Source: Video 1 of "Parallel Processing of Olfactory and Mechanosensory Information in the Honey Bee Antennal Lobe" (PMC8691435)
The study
The authors use two-photon calcium imaging in living honey bees (Apis mellifera) to test whether and how the antennal lobe, the first olfactory brain centre, is affected by airflow with and without odor. Its units, the glomeruli, were identified with an atlas.

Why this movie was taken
It belongs to the clean-air experiment. Projection neurons were loaded with the calcium dye fura2-dextran; the flagella were free to move. The two panels show the same imaging plane under low flux (LF, 0.25 m/s, left) and high flux (HF, 1.8 m/s, right). Colour is relative fluorescence change in percent, sign-inverted so that yellow means calcium above the pre-stimulus baseline and blue below (scale about -35 to 35). Red outlines and numbers mark identified glomeruli. Images were acquired at 10.083 frames per s with a 280 µm field; air pulses lasted 6 s. No clock or stimulus marker is visible in the supplied frames; movie timing, any cropping and whether trials were averaged are not stated.

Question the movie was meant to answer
Does the calcium signal in the glomeruli change during clean airflow, in which glomeruli and in what direction, and does it differ between the two air speeds?

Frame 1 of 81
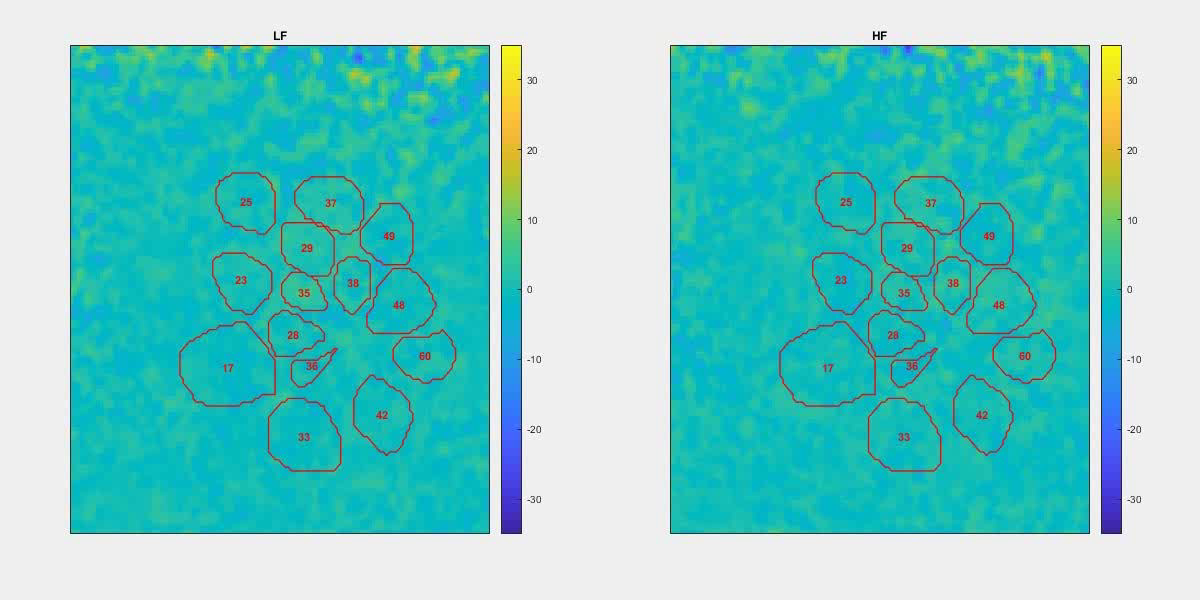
The antennal lobe is at rest here, with projection neurons in every outlined glomerulus close to their own pre-stimulus calcium level. Each glomerulus is a knot of synapses where axons of olfactory receptor neurons from the antenna, typically sharing one receptor type, meet local neurons, many of them inhibitory, and projection neurons that carry the result to the mushroom bodies and lateral horn. Only projection neurons hold fura2-dextran, so the map reports the lobe's output, mainly calcium entering their dendrites with synaptic drive and spiking; receptor and local neurons act unseen.

Clean air asks whether this circuit also registers the mechanical push of wind. The free flagella can bend, so the drive could come from mechanosensors in the antenna or from receptor neurons themselves, and inhibition could push some glomeruli below baseline.

At both air speeds the glomeruli sit within a few percent of zero and barely stand out from the surrounding tissue; 29 and 35 are perhaps slightly raised under LF, too little to call a response. The stronger speckle beyond glomeruli 25 and 37 follows no glomerular border and is probably noise from weakly stained tissue. Zero does not mean silence: bee projection neurons are known to fire spontaneously, so calcium can move either way.

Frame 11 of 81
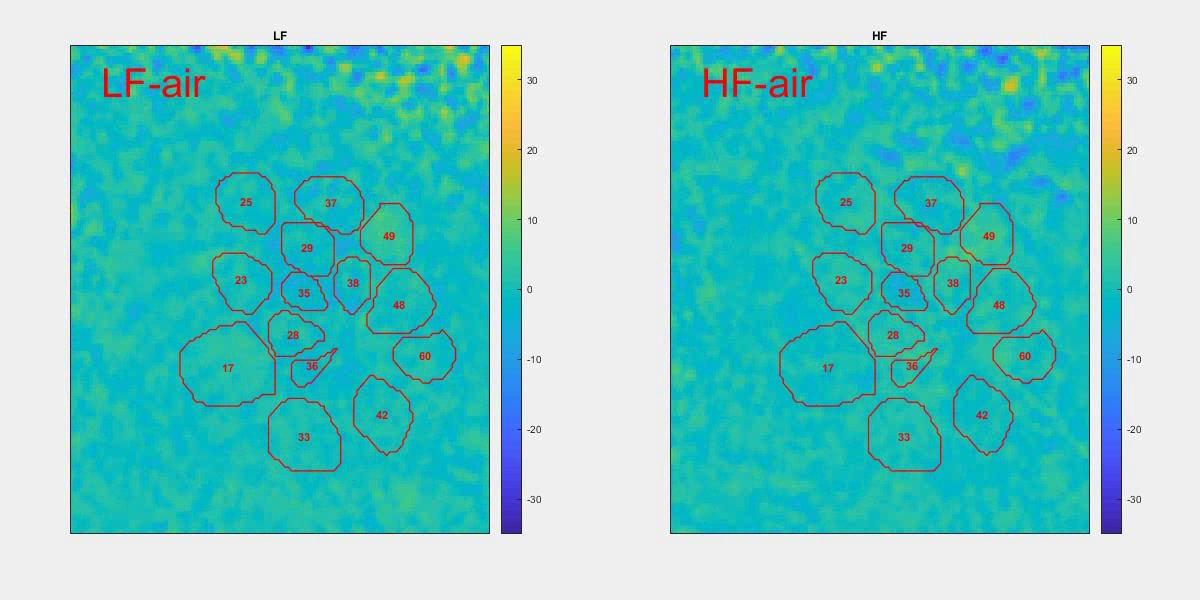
The lobe's output is still essentially at rest, although the "LF-air" and "HF-air" labels appeared one image ago, so wind has probably not yet reached the antenna or not yet changed projection-neuron drive. Almost every glomerulus stays within 1-2% of baseline at both air speeds, as it did through the preceding frames, so the slight rise of 29 and 35 noted earlier under LF was resting fluctuation.

The largest shifts are a rise of 3-4% in 49 and a dip of about 3% in 35, in both panels. They only just exceed the swings these two glomeruli showed at rest, 49 was already drifting upward before the labels, and they do not recur clearly at this moment in companion recordings of the same outlined plane. I therefore would not call them a wind response. Background activity is the likelier source: bee projection neurons show calcium fluctuations without any odor (PMC3825135), and a small displacement of the brain could add to them.

No difference between air speeds has emerged. The stronger speckle beyond 37 under HF crosses glomerular borders and could reflect slight brain movement.

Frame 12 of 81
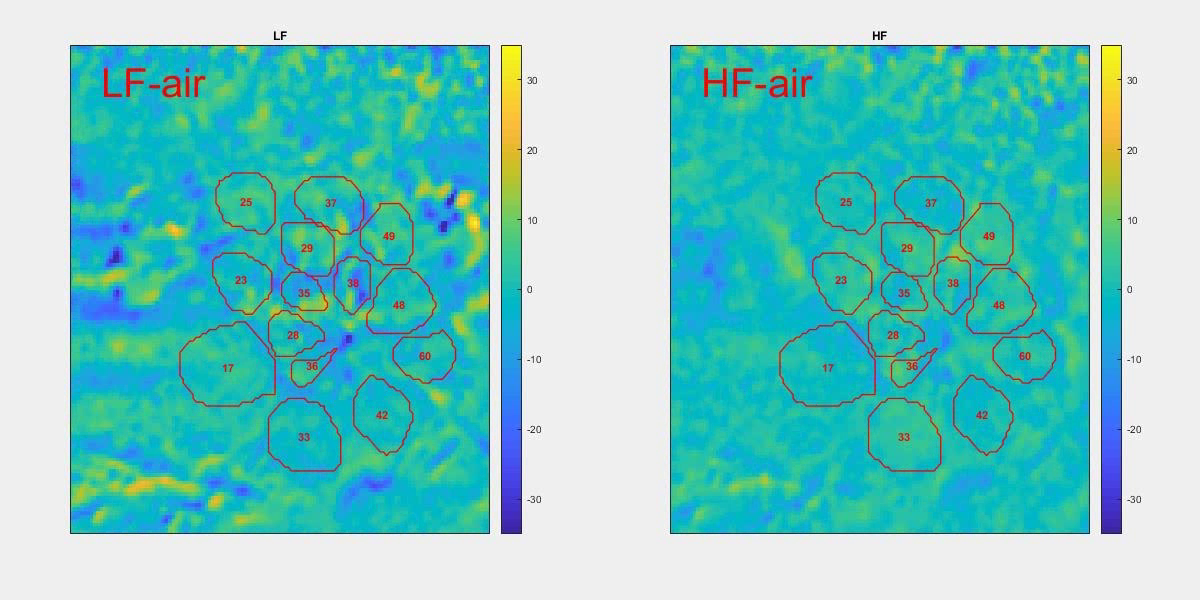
The brain has most likely been jolted under the microscope, so this frame says little about projection-neuron calcium, particularly under LF. There, glomerulus 38 splits lengthwise into a raised and a lowered half, 35 is raised only along its border facing 28, and paired rises and dips streak through tissue outside the glomeruli. Synaptic drive should lift or lower a glomerulus more coherently; stained edges moving against the baseline image produce such pairs.

Both panels are disturbed in the same image, two after the labels appeared, which points to the air switching on rather than to a chance movement. A puff pushing on the head, a knock from the valve, or a quick contraction of antennal or gut muscles in a startled bee could each do this, and the movie cannot separate them.

HF shows weaker streaks, so the difference between panels is not evidence that slower air drives the lobe harder. Glomerulus 36 is slightly raised in both panels, but is too small and too near the disturbed tissue to trust. The large outputs 42 and 33 are still within a few percent of baseline, so no wind response can be read yet.

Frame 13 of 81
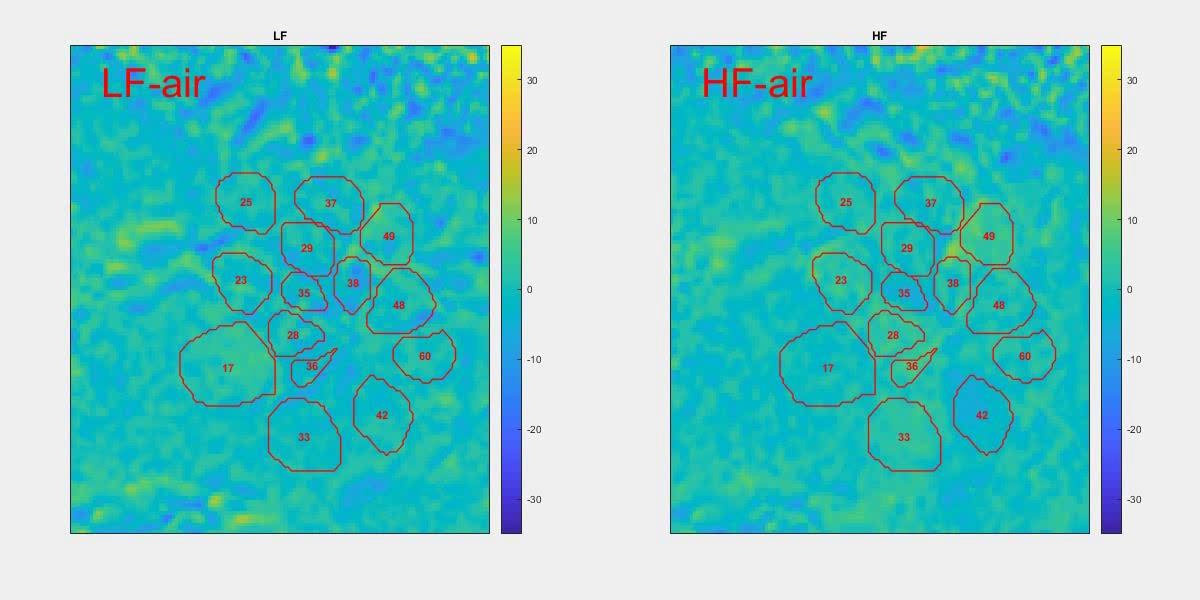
The brain has settled back almost to its resting position, so projection-neuron calcium can be read again. Under LF the paired streaks have mostly faded and 38 no longer splits into opposing halves, though weak streaks remain outside the glomeruli. Such a quick reversal fits a brief jolt better than calcium, which usually clears more slowly from dye-filled dendrites.

Under HF, projection neurons in glomerulus 42 have dropped about 3% below baseline. The shift is small but well outside that glomerulus's resting swings of less than 1%, it fills the outline and ends at its border, as expected if one glomerulus loses receptor drive or gains local inhibition, and LF shows no match. This is probably the first sign of a wind response, about 0.1 s after the jolt that seems to mark the air's arrival.

Glomeruli 49 and 35 still show small shifts, with 49 slightly raised in both panels and 35 lowered mainly under HF. Both are close to what they did at rest and near the disturbed tissue, so I would not read drive into them.

Stronger wind may be suppressing some outputs first, but one frame cannot establish that.

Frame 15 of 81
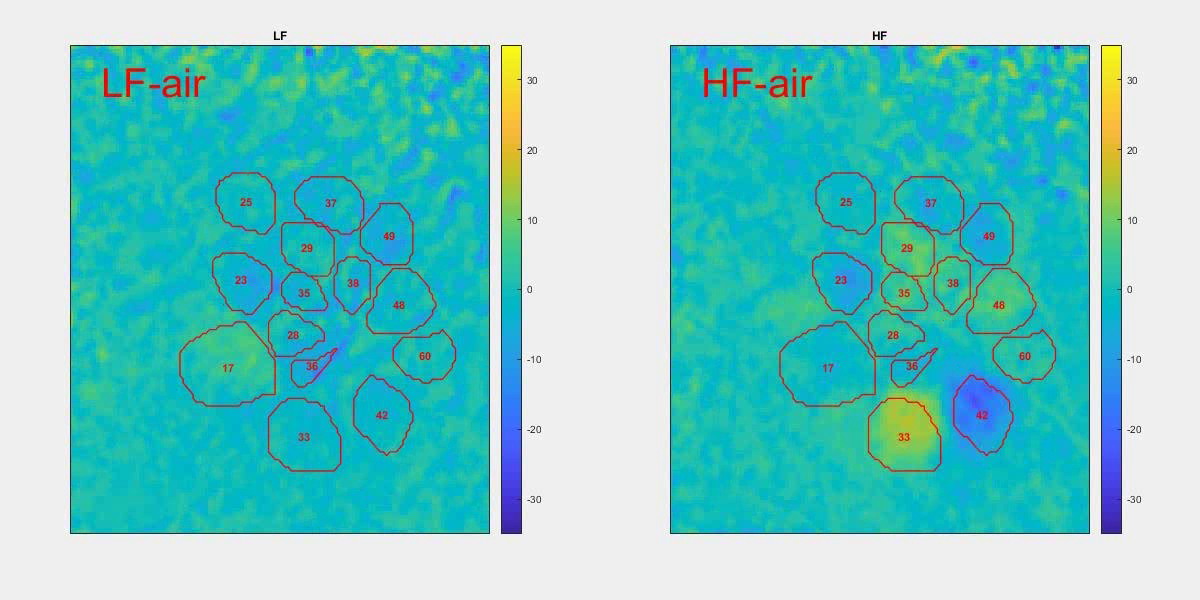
Under the stronger airflow, the lobe's output is now clearly diverging: projection neurons in glomerulus 33 gain calcium, reaching roughly 15% above baseline at their core, while those in neighbouring 42 fall to about 20% below. Both build steadily, 42 extending the dip suspected earlier. They fill most of their glomeruli and grow as the motion streaks fade, so brain movement is an unlikely cause. Weaker HF rises appear in 29, 48 and 35.

Glomeruli 23 and 49 behave differently. They begin to fall now at both air speeds, by a similar 4-5%, although 33, 48 and 29 under LF have not moved and 42 there has only just begun to dip. The slow air has therefore already reached the antenna and changed lobe output, through whichever pathway withdraws drive from 23 and 49.

Excitatory drive from the antenna probably reaches 33, while 42, 23 and 49 lose spontaneous activity through local inhibition or reduced receptor firing. The adjacency of 33 and 42 does not prove that one inhibits the other. Under LF, 17 shows a mild, persistent rise of about 3%. Air speed so far changes the excited outputs and the strength of 42's suppression, but not the start of suppression in 23 and 49.

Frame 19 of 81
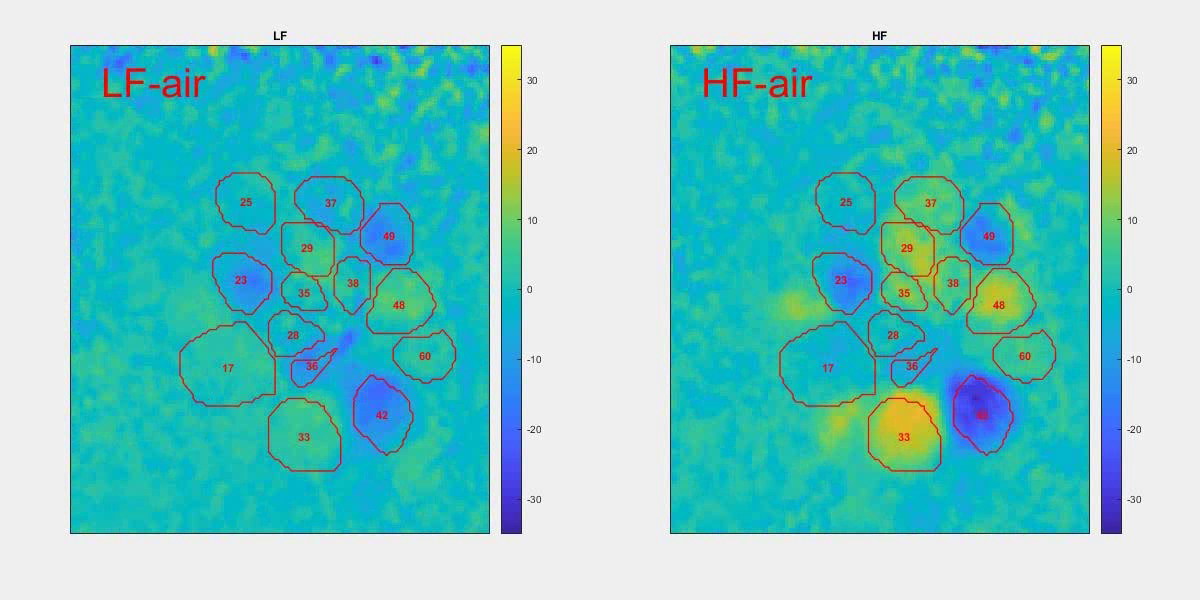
The slower air now recruits much of the pattern seen in faster air, but the lag depends on the glomerulus. Under LF, projection neurons in 42 fall steadily to roughly 15% below baseline, and 48, 29 and 33 only now begin to rise. Glomeruli 23 and 49, by contrast, have deepened almost in step at the two speeds, to about 10-12% below baseline. Slow air arriving late at the antenna would have delayed every glomerulus, so the lag in 33, 48 and 42 more likely reflects weaker drive that takes longer to build or to overcome local inhibition. Meanwhile 17's mild LF rise is fading.

Under HF, 42 reaches about 25-30% below baseline while 33 approaches 20% above; 48 climbs quickly then levels off, and 35 joins 29 near 10%. Glomerulus 37 starts to rise under HF alone, while under LF it dips slightly, so air speed also affects which outputs respond. Patches beside 33 and between 23 and 17 are probably unoutlined glomeruli.

Stronger wind probably delivers greater antennal drive, engaging excitation sooner. Glomeruli 23 and 49 dip similarly at both speeds, perhaps because weak airflow already removes much of their spontaneous activity, whereas 42, 33 and 48 still scale with flow.

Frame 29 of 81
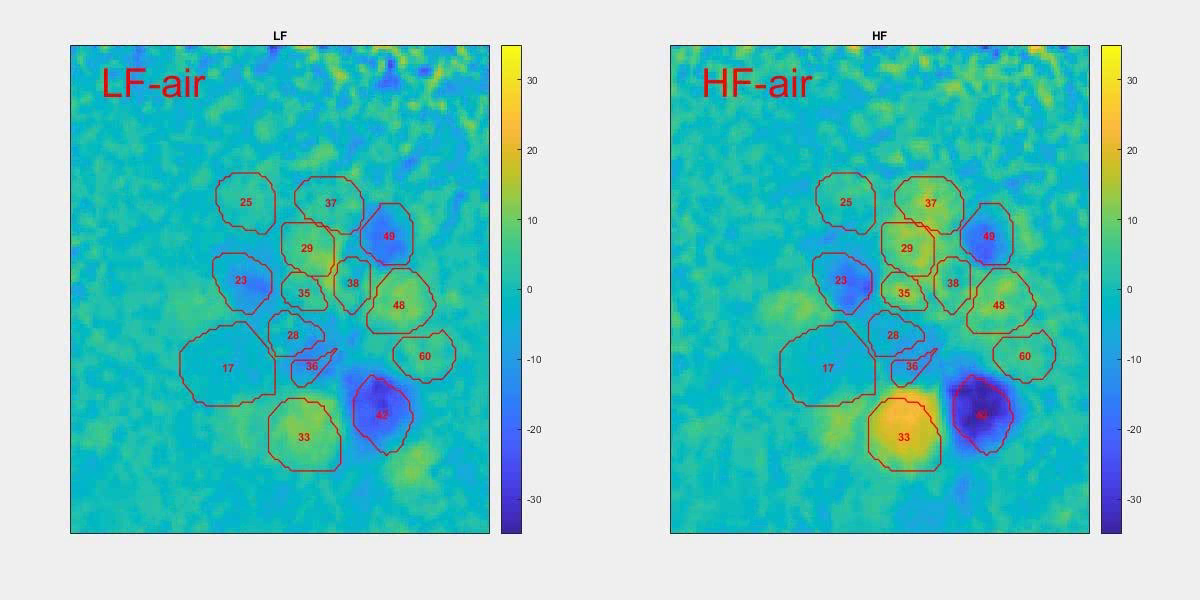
Projection neurons are settling into a sustained wind response, but individual glomeruli follow different time courses. Under HF, 33 holds at roughly 20-25% above baseline while 42 sinks to about 30-35% below, close to the scale's floor, so any further drop would be hard to see. Glomerulus 48 instead falls to about 10%, and the unoutlined patch between 23 and 17 fades too. A general drop in antennal drive would not spare 33, so these fading outputs probably reflect adaptation of their own inputs or slowly growing local inhibition.

Under LF the response is still catching up: 42 reaches about 25% below baseline, and 33 and 48 climb to about 10%. The two speeds therefore now nearly match in 48, so its earlier scaling with flow was transient; 33, 42 and 37 still differ.

Glomeruli 23 and 49 stay equally suppressed at both speeds, implying maintained inhibition or reduced receptor drive. An unoutlined patch beyond 42 rises mainly under LF, so not every response grows with wind.

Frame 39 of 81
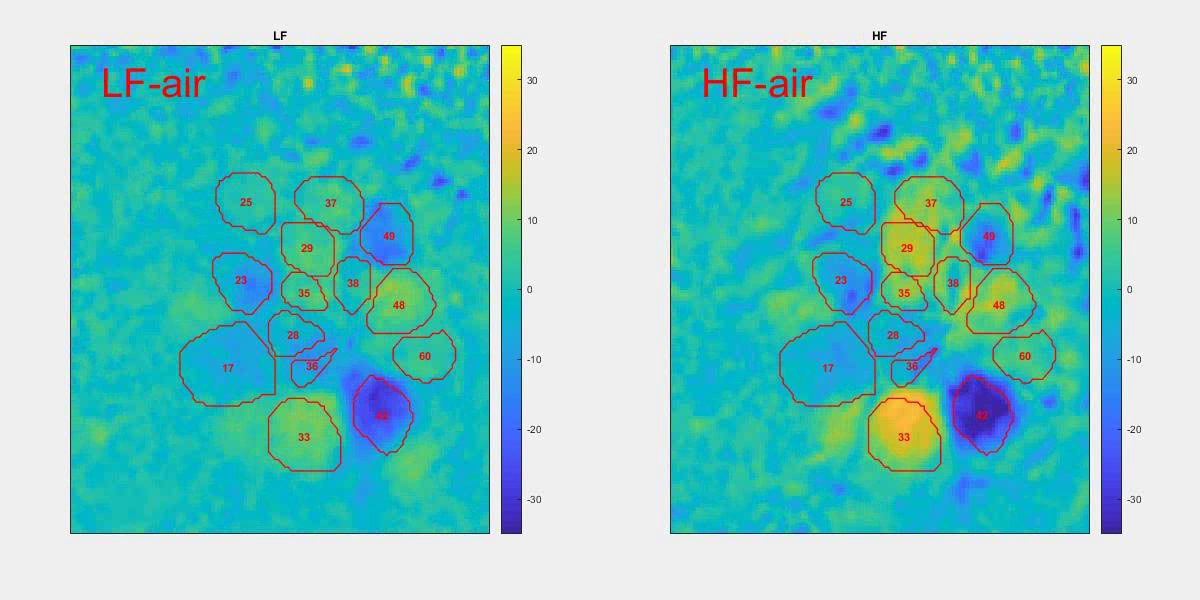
Most projection neurons are holding their wind response, with slow adjustments in a few glomeruli. At HF, 33 stays about 20-25% above baseline and 42 remains near the scale's floor; at LF, 33 holds near 10% while 42 stays about 25% below. Sustained air therefore keeps both excitation and suppression engaged, and the air-speed difference in this pair survives.

Glomerulus 29 climbs to roughly 15% under HF, starting before the strong streaks return and filling its outline, while LF changes little. Its neurons are probably summing weak antennal drive, or being released from inhibition. Suppression in 23 eases, more clearly under HF, perhaps through adaptation of inhibition, whereas 17 drifts a few percent below baseline at both speeds.

The brain is probably shifting again under HF: paired streaks grow beyond 37, and 38 shows raised edges around a low centre. The late brightening of 48 and mottling of 49 are therefore not secure calcium changes.

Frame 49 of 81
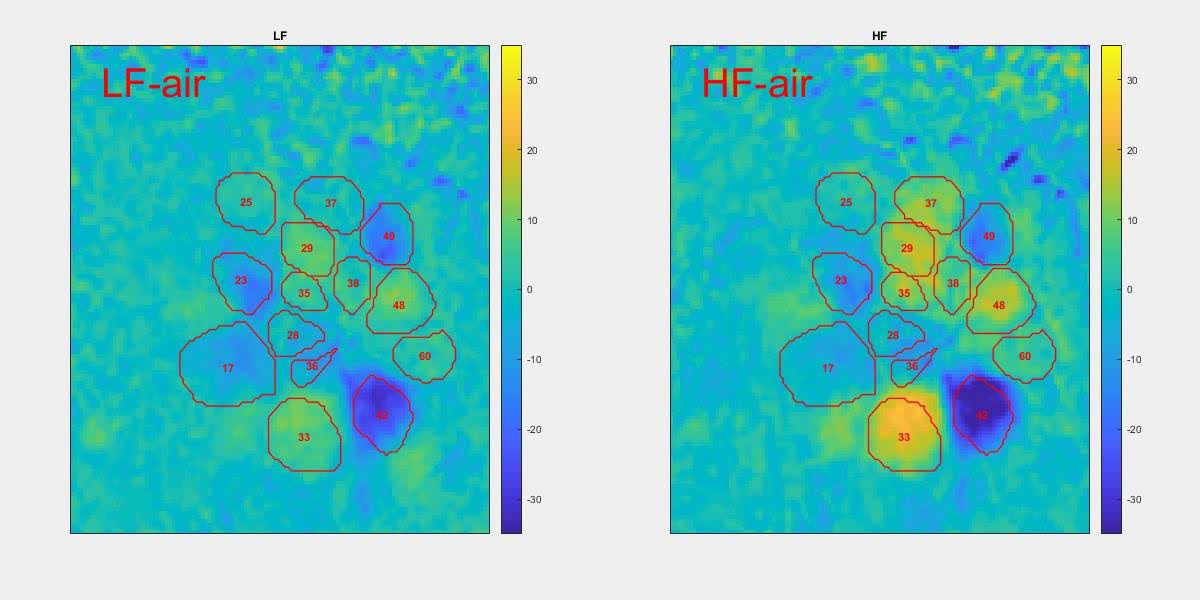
The lobe is holding a tonic wind response. Under HF, 33 stays about 20-25% above baseline and 42 remains near the scale's floor, with the weaker LF versions also unchanged. Input that signalled only the arrival of wind should have let both drift back, so the antenna probably keeps sending drive while the air flows, perhaps with local circuits helping to sustain it.

The brain has settled again under HF: most streaks beyond 37 fade, 38 loses its raised edges, and 49 becomes a more even dip. Glomerulus 48 nevertheless stays raised, ending near 15% and filling most of its outline, so its late brightening, which I had distrusted, was probably real calcium. LF holds near 10%, so a modest air-speed difference has returned in 48. Its projection neurons may be regaining drive, or escaping the inhibition that curbed them earlier.

Glomeruli 29 and 37 also stay higher under HF, whereas 23, 49 and 17 remain similarly lowered at both speeds; the easing in 23 has not clearly continued.

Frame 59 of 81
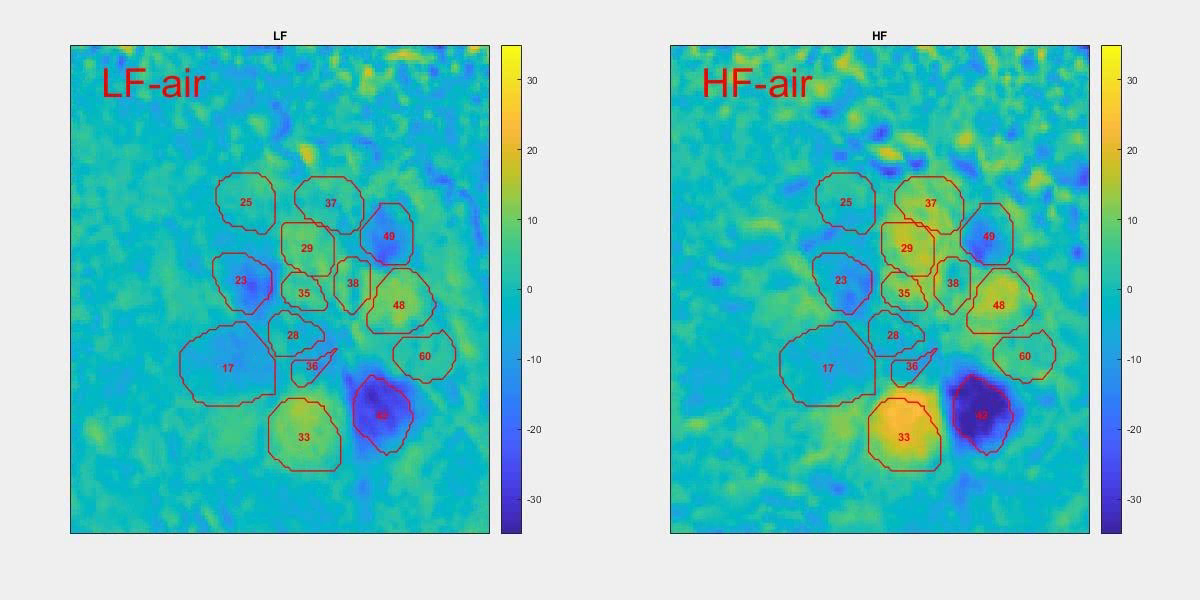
The lobe keeps its tonic wind response almost unchanged, so neither the excited nor the suppressed outputs show appreciable adaptation over this stretch. Projection neurons in 33 and 42 hold their opposite shifts, both still larger under HF, while 23, 49 and 17 stay lowered at both speeds. Drive from the antenna, and whatever withdraws input from or inhibits 42, is therefore probably still being renewed as the air flows.

The brain shifts briefly again under LF: paired streaks appear beyond 37 and 49, 38 shows raised edges around a low centre, and most of this has faded by now, just as streaks return under HF. Glomerulus 48 brightens unevenly with the LF shift and ends only slightly raised over its earlier level, so I would not call that new calcium. These shifts are weaker than the onset jolt, come at different moments in the two panels and match no label change, so they are probably spontaneous muscle or haemolymph movements, separate from whatever jolted both panels together when the air came on.

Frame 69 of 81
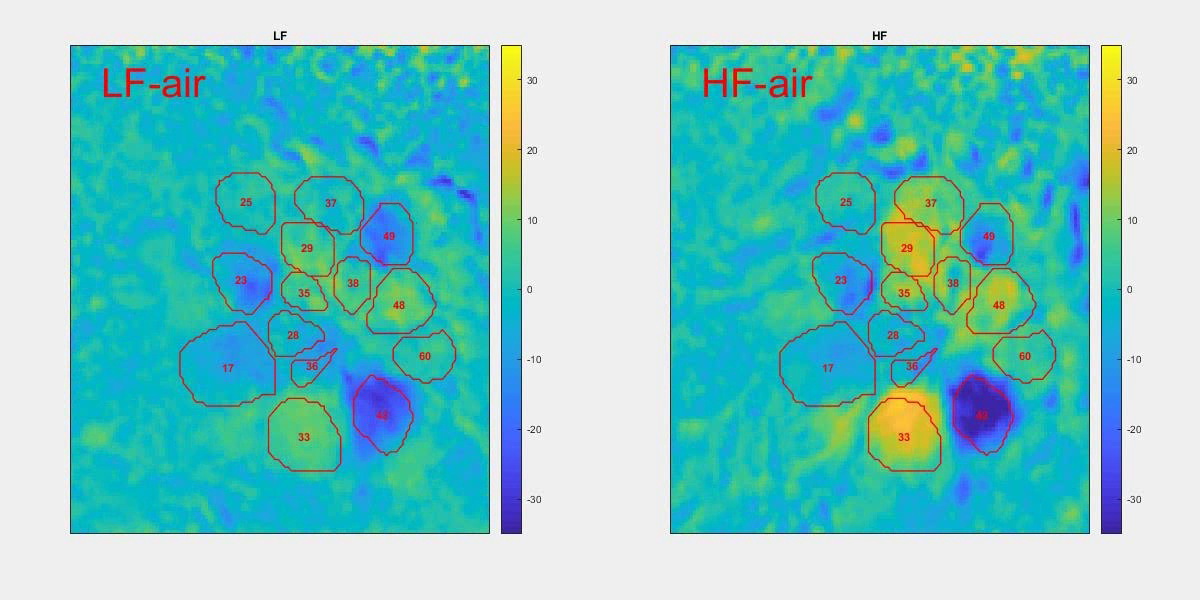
Tonic output in the lobe's main responders continues through this stretch. Under HF, projection neurons in 33 stay about 20-25% above baseline at their core and those in 42 remain near the scale's floor, whether the brain is shifting or still. Under LF, 42 stays deeply lowered, while 33 only wavers by a couple of percent around a level it has held since early in the pulse, so I see no adaptation there. Suppression in 23, 49 and 17 persists at both speeds, so whatever withholds their input or inhibits them has not worn off.

Some HF outputs need care because motion streaks are strengthening. Glomerulus 29 brightens unevenly, mainly toward 37, as streaks return now, and that last increment is probably displacement. In the steadier moments of the pulse, however, 29 still averages about 13% under HF against 7% under LF, 35 about 10% against 5%, and 37 about 10% against almost nothing, so faster air does raise these outputs. Glomerulus 48 is less secure: it follows the streaks more closely, and its steady HF level lies only a few percent above LF. Wind speed therefore seems to be carried by several outputs, with 33, 42 and 37 the clearest.

